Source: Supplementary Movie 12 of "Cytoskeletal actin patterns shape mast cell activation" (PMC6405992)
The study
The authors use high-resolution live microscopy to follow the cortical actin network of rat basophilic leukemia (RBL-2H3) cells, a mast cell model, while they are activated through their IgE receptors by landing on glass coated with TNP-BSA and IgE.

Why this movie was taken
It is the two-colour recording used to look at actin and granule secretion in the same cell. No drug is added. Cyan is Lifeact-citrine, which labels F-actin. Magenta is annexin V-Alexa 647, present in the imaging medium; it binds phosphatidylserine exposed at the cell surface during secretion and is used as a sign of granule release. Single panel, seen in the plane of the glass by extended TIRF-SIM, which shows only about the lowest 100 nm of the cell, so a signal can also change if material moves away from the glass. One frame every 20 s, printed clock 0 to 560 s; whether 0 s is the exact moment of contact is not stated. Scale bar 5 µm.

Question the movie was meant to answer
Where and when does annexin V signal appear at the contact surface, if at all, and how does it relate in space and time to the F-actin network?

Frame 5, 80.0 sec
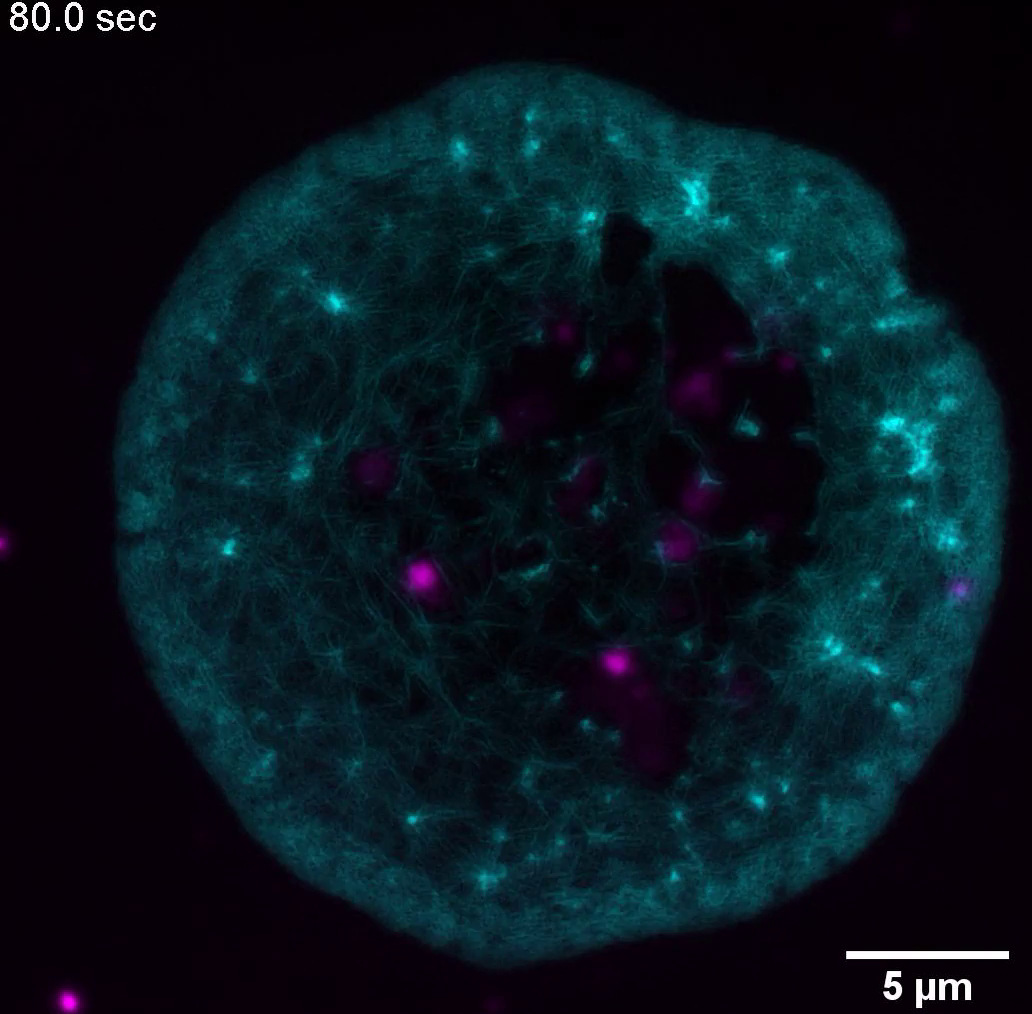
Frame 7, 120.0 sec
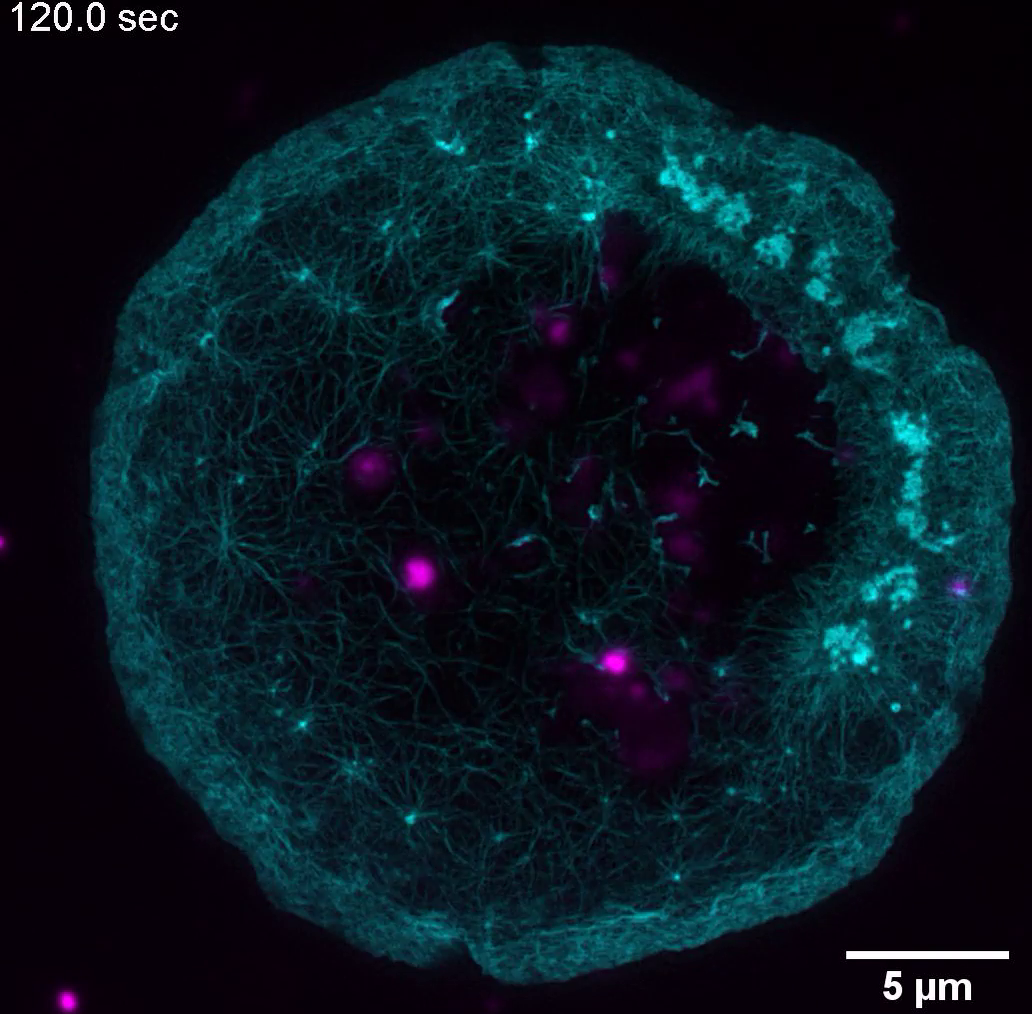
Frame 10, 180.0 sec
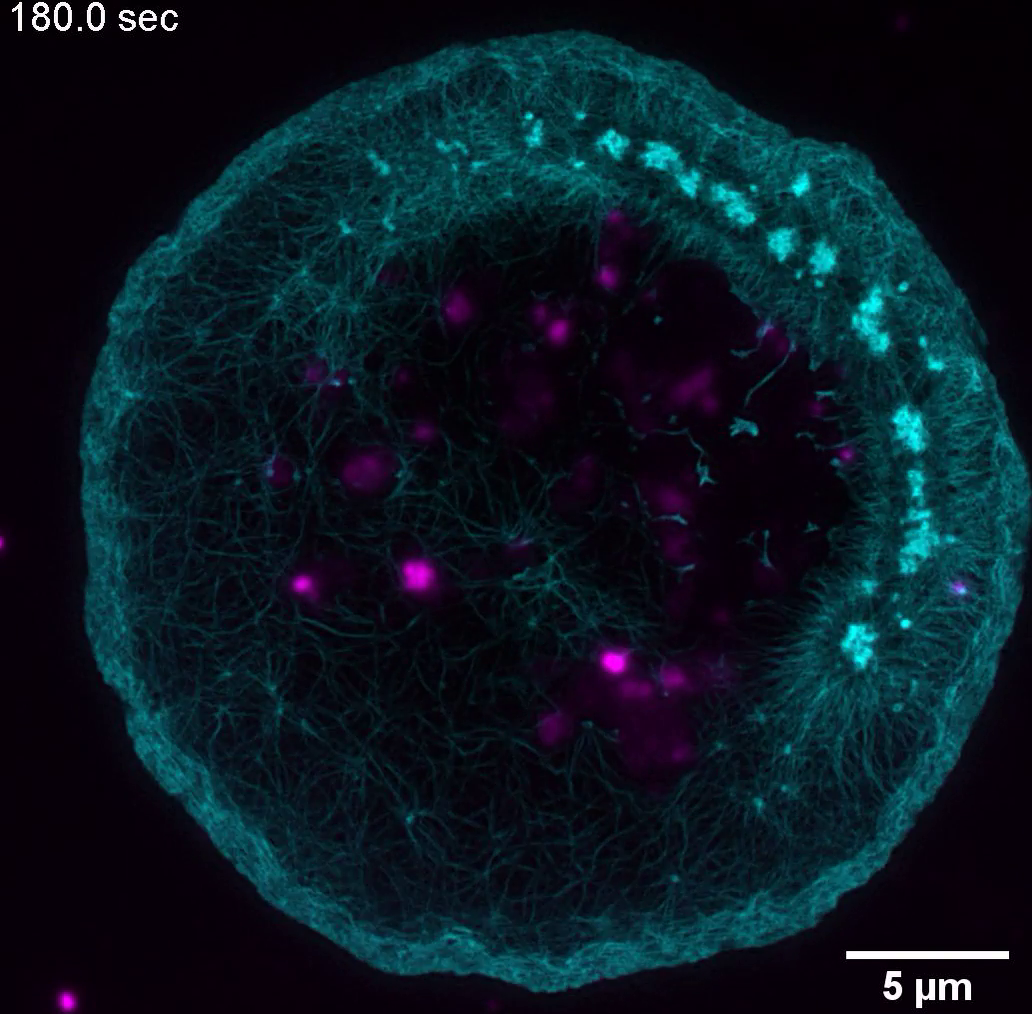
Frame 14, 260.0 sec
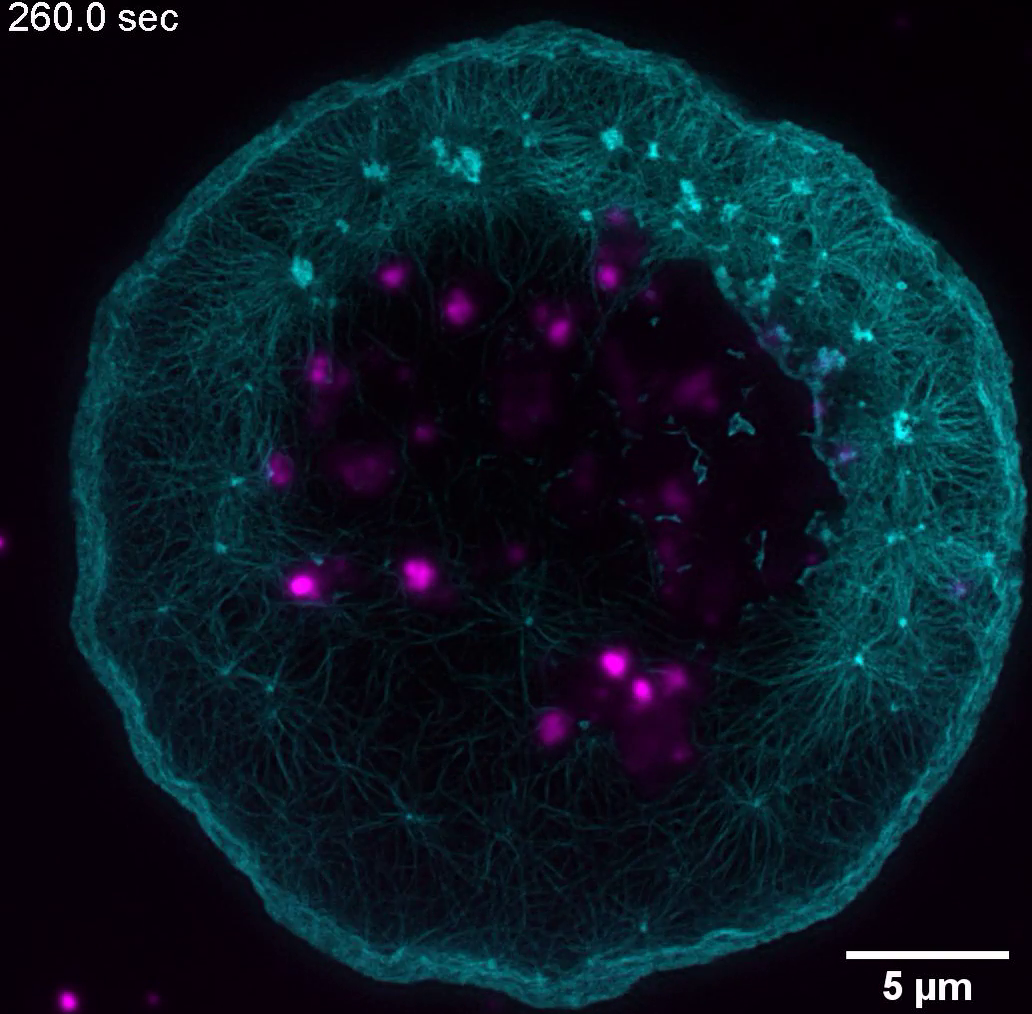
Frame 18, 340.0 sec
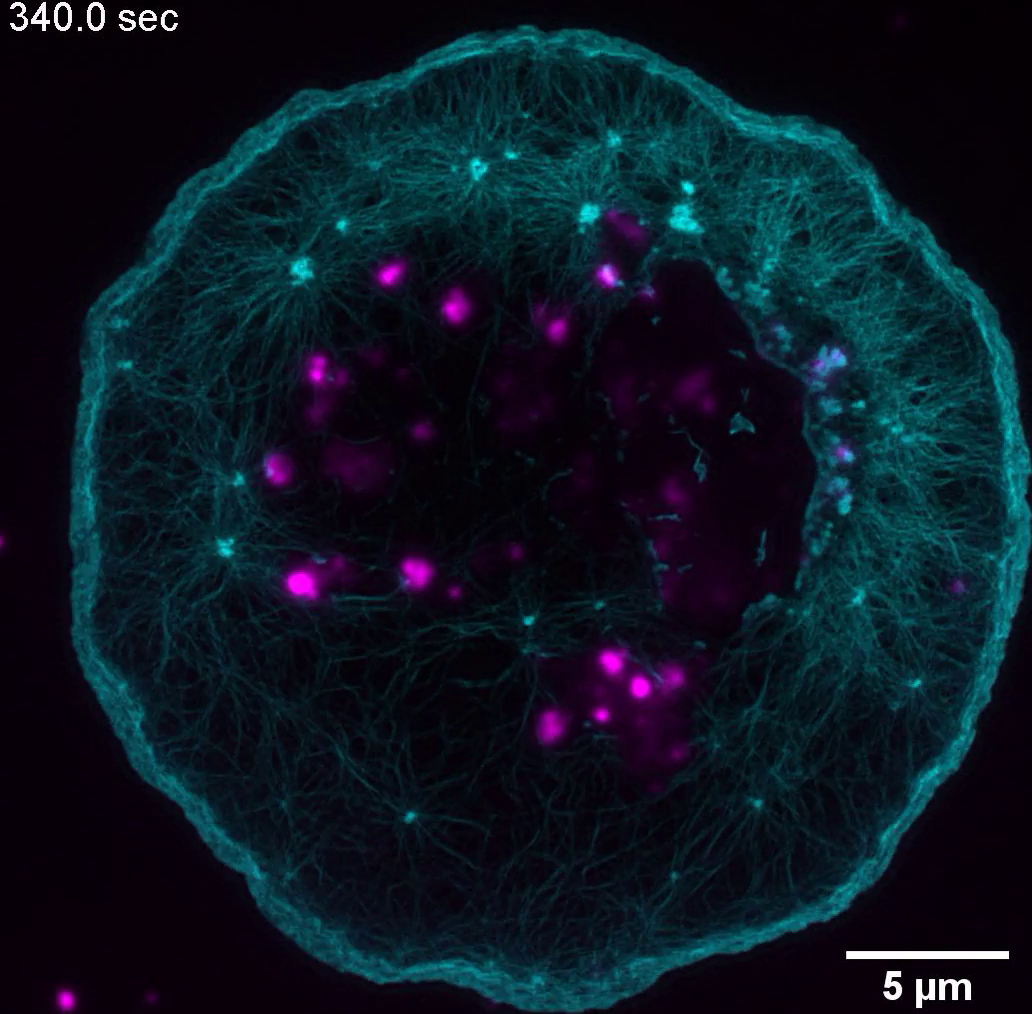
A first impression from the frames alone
The most completely cleared membrane has the weakest annexin V sites; the strongest growth is where sparse actin remains or returns. Seen: patches inside the large cleared zone, including a triangular one visible from about 60 s, stay dim with nearly the same shape to the end. Spots on the central side opposite, and near the lower lamella, appear at similar or later times but brighten for minutes until some saturate the display. Inference: there may be two kinds of site. One is an early, limited exposure in bare membrane, and the other keeps gaining membrane or probe where some cortex is present. That would mean partial actin clearing, or renewed filaments, supports sustained release better than complete removal. Differences in membrane height could also dim the cleared-zone sites.

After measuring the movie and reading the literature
Annexin spots stay dim in large cleared zone
In one mast cell, annexin V spots inside the largest actin-free area mostly stay dim (11 of 12 gained little) while 11 of 29 spots elsewhere became bright, but spot growth did not follow local actin and one equally bare patch was among the brightest places.

When mast cells secrete, phosphatidylserine appears on the surface and binds annexin V. The first reader saw that sites in the largest cleared area stay dim and proposed that partial or returning actin sustains release.

What cannot be tested comes first. There is one annexin cell, no granule marker, no height measurement and no diffusion measurement, so no mechanism can be shown.

The dimness itself is seen. Of 12 zone sites, 1 ends above 100 levels, and that one sits on the edge; of 29 sites elsewhere, 11 do (Fisher p=0.07). Eleven of 12 zone sites gain less than 4 levels per minute, against 9 of 29 others. Comparing final levels gives p=0.034, or 0.07 against the central side alone. The same contrast is printed at 720 s, so it lasts. The division into two kinds of site is unsettled: final levels split into two groups, slopes do not.

The link to actin is weaker. Between sites there is a slight tendency for surrounding actin to go with a brighter end (rho 0.33, p=0.037, 41 sites). Within sites there is none (rho 0.02, p=0.67), and gain is no faster when actin returns (8.0/min) than while it is lost (10.4/min). Movie 13 gains annexin as actin falls, as does the paper's mean trace. The clearest spatial exception is a 5.5 um2 patch near the lower lamella, bare from frame 4, that becomes one of the brightest places. It is 1 of 9 such bare pockets; the other 8 end dim. So bareness is not sufficient for dimness in one patch, while most bare membrane in this cell is dim.

I first considered spreading of exposed lipid. A faint haze does grow in the zone, 5 to 14 with spots masked, against 5 to 7 in central membrane. But pocket size does not predict brightness (p=0.14), two small enclosed pockets are dim, the per-area comparison shifts with background choice, the haze edge is gradual, and the main zone patches keep their shape. I put this at 0.2. Regional granule supply or site type is at 0.4 by default, without direct evidence. Height is at 0.25: the membrane dye shows basal membrane under the zone but cannot resolve 100 nm.

The source paper reports opening before annexin gain and does not compare sites. The nearest opened paper finds NK secretion in small, locally sparse actin regions rather than cleared ones. What remains is a printed but undiscussed contrast in one cell; the proposed mechanism is not supported, though not excluded.

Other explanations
Height of membrane above the glass, 0.25. For: TIRF sees about 100 nm; CellMask looks dimmer in the centre in Supp. Fig. 4B, though also in 4C with actin back. Against: spot half-widths overlap, 0.27-0.45 um in zone and 0.24-0.42 um outside, though saturated spots are unreliable; haze is brighter than cell-free glass. Cannot be tested here.
Spread in bare membrane and trapping in enclosed pockets, 0.2. For: growing haze; three zone areas end at 15, 15 and 17. Against: two small enclosed bare pockets on the central side end dim, 19 and 22; pocket area against brightness is not significant (rho -0.54, p=0.14, n=9); main zone patches keep their shape; zone versus central excess per area depends on background choice: 13.0 vs 14.4, 16.0 vs 15.4, 8.0 vs 17.4, or 13.0 vs 10.3 with a wider outline; large early holes are barely above their rings (4-7 vs 4-5).
First reader's reading, partial or returning actin sustains release, 0.1. For: weak between-site correlations and 8 of 9 dim bare pockets. Against: within-site null, faster gain while actin is lost than when it returns, lower patch, Movie 13.
Other, including codec or channel artefact in the haze, 0.05 for the contrast as a whole. The haze itself is only about 10 levels; red is noisier under cyan, and non-annexin Movies 6 and 9 also show 4-11 in bare areas at early times against 0 outside the cell, with probes that label the cell.

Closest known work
PMC3172191 (opened), the nearest: NK cells degranulate in small locally hypodense actin regions, in neither minimal nor maximal actin, not by wholesale clearing. Same: productive sites in small openings of a sparse network. Differs: NK cells, pHluorin-LAMP1 events, no large cleared zone in the same cell. Left as new: only that, in one mast cell, spots in a large cleared zone stay dimmer than spots elsewhere.
PMC5013665 (opened): F-actin assembly drives merging of fused vesicles in chromaffin cells; latrunculin A cuts shrink fusion from 68 to 19%. Shares actin control of fused membrane; differs in cell, vesicle size and seconds timescale.
PMC6663088 (opened by word search, no matching passage).
PMC4448150 (not opened; abstract): actin depletion precedes CTL secretion. PMC5500227 (not opened; abstract): actin fences confine membrane proteins.
Nine searches returned no title or opening comparing annexin sites in bare and sparse-actin membrane of a mast cell.

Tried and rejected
Equal annexin per area in zone and central side: withdrawn as evidence, it changes with background and outline. Confinement by pocket size: no significant relation at any of three thresholds (n=7, 9, 10; rho -0.58, -0.54, -0.31; p=0.17, 0.14, 0.39), nor for 6 late-bare pockets (rho -0.6, p=0.21). Sharp haze step at the actin edge: not found on the right at frame 29 (13-14 from -20 to -8 px outside, 14-15 inside); gradual on the left, 7 -> 15 over about 40 px. The crisp early outline in the high-gain view is therefore largely a change of noise texture. Final actin occupancy as predictor: null across all 50 sites, rho -0.06, p=0.68. Saturation as sole cause: rejected, traces rise before saturating. Lamella and rim detections were left out of the zone comparison; of 9 rim sites none exceeds 150, so dense actin is not bright either. Frames 2, 5 and 23 are blurred and were excluded from fits. Bead drift 4 px.

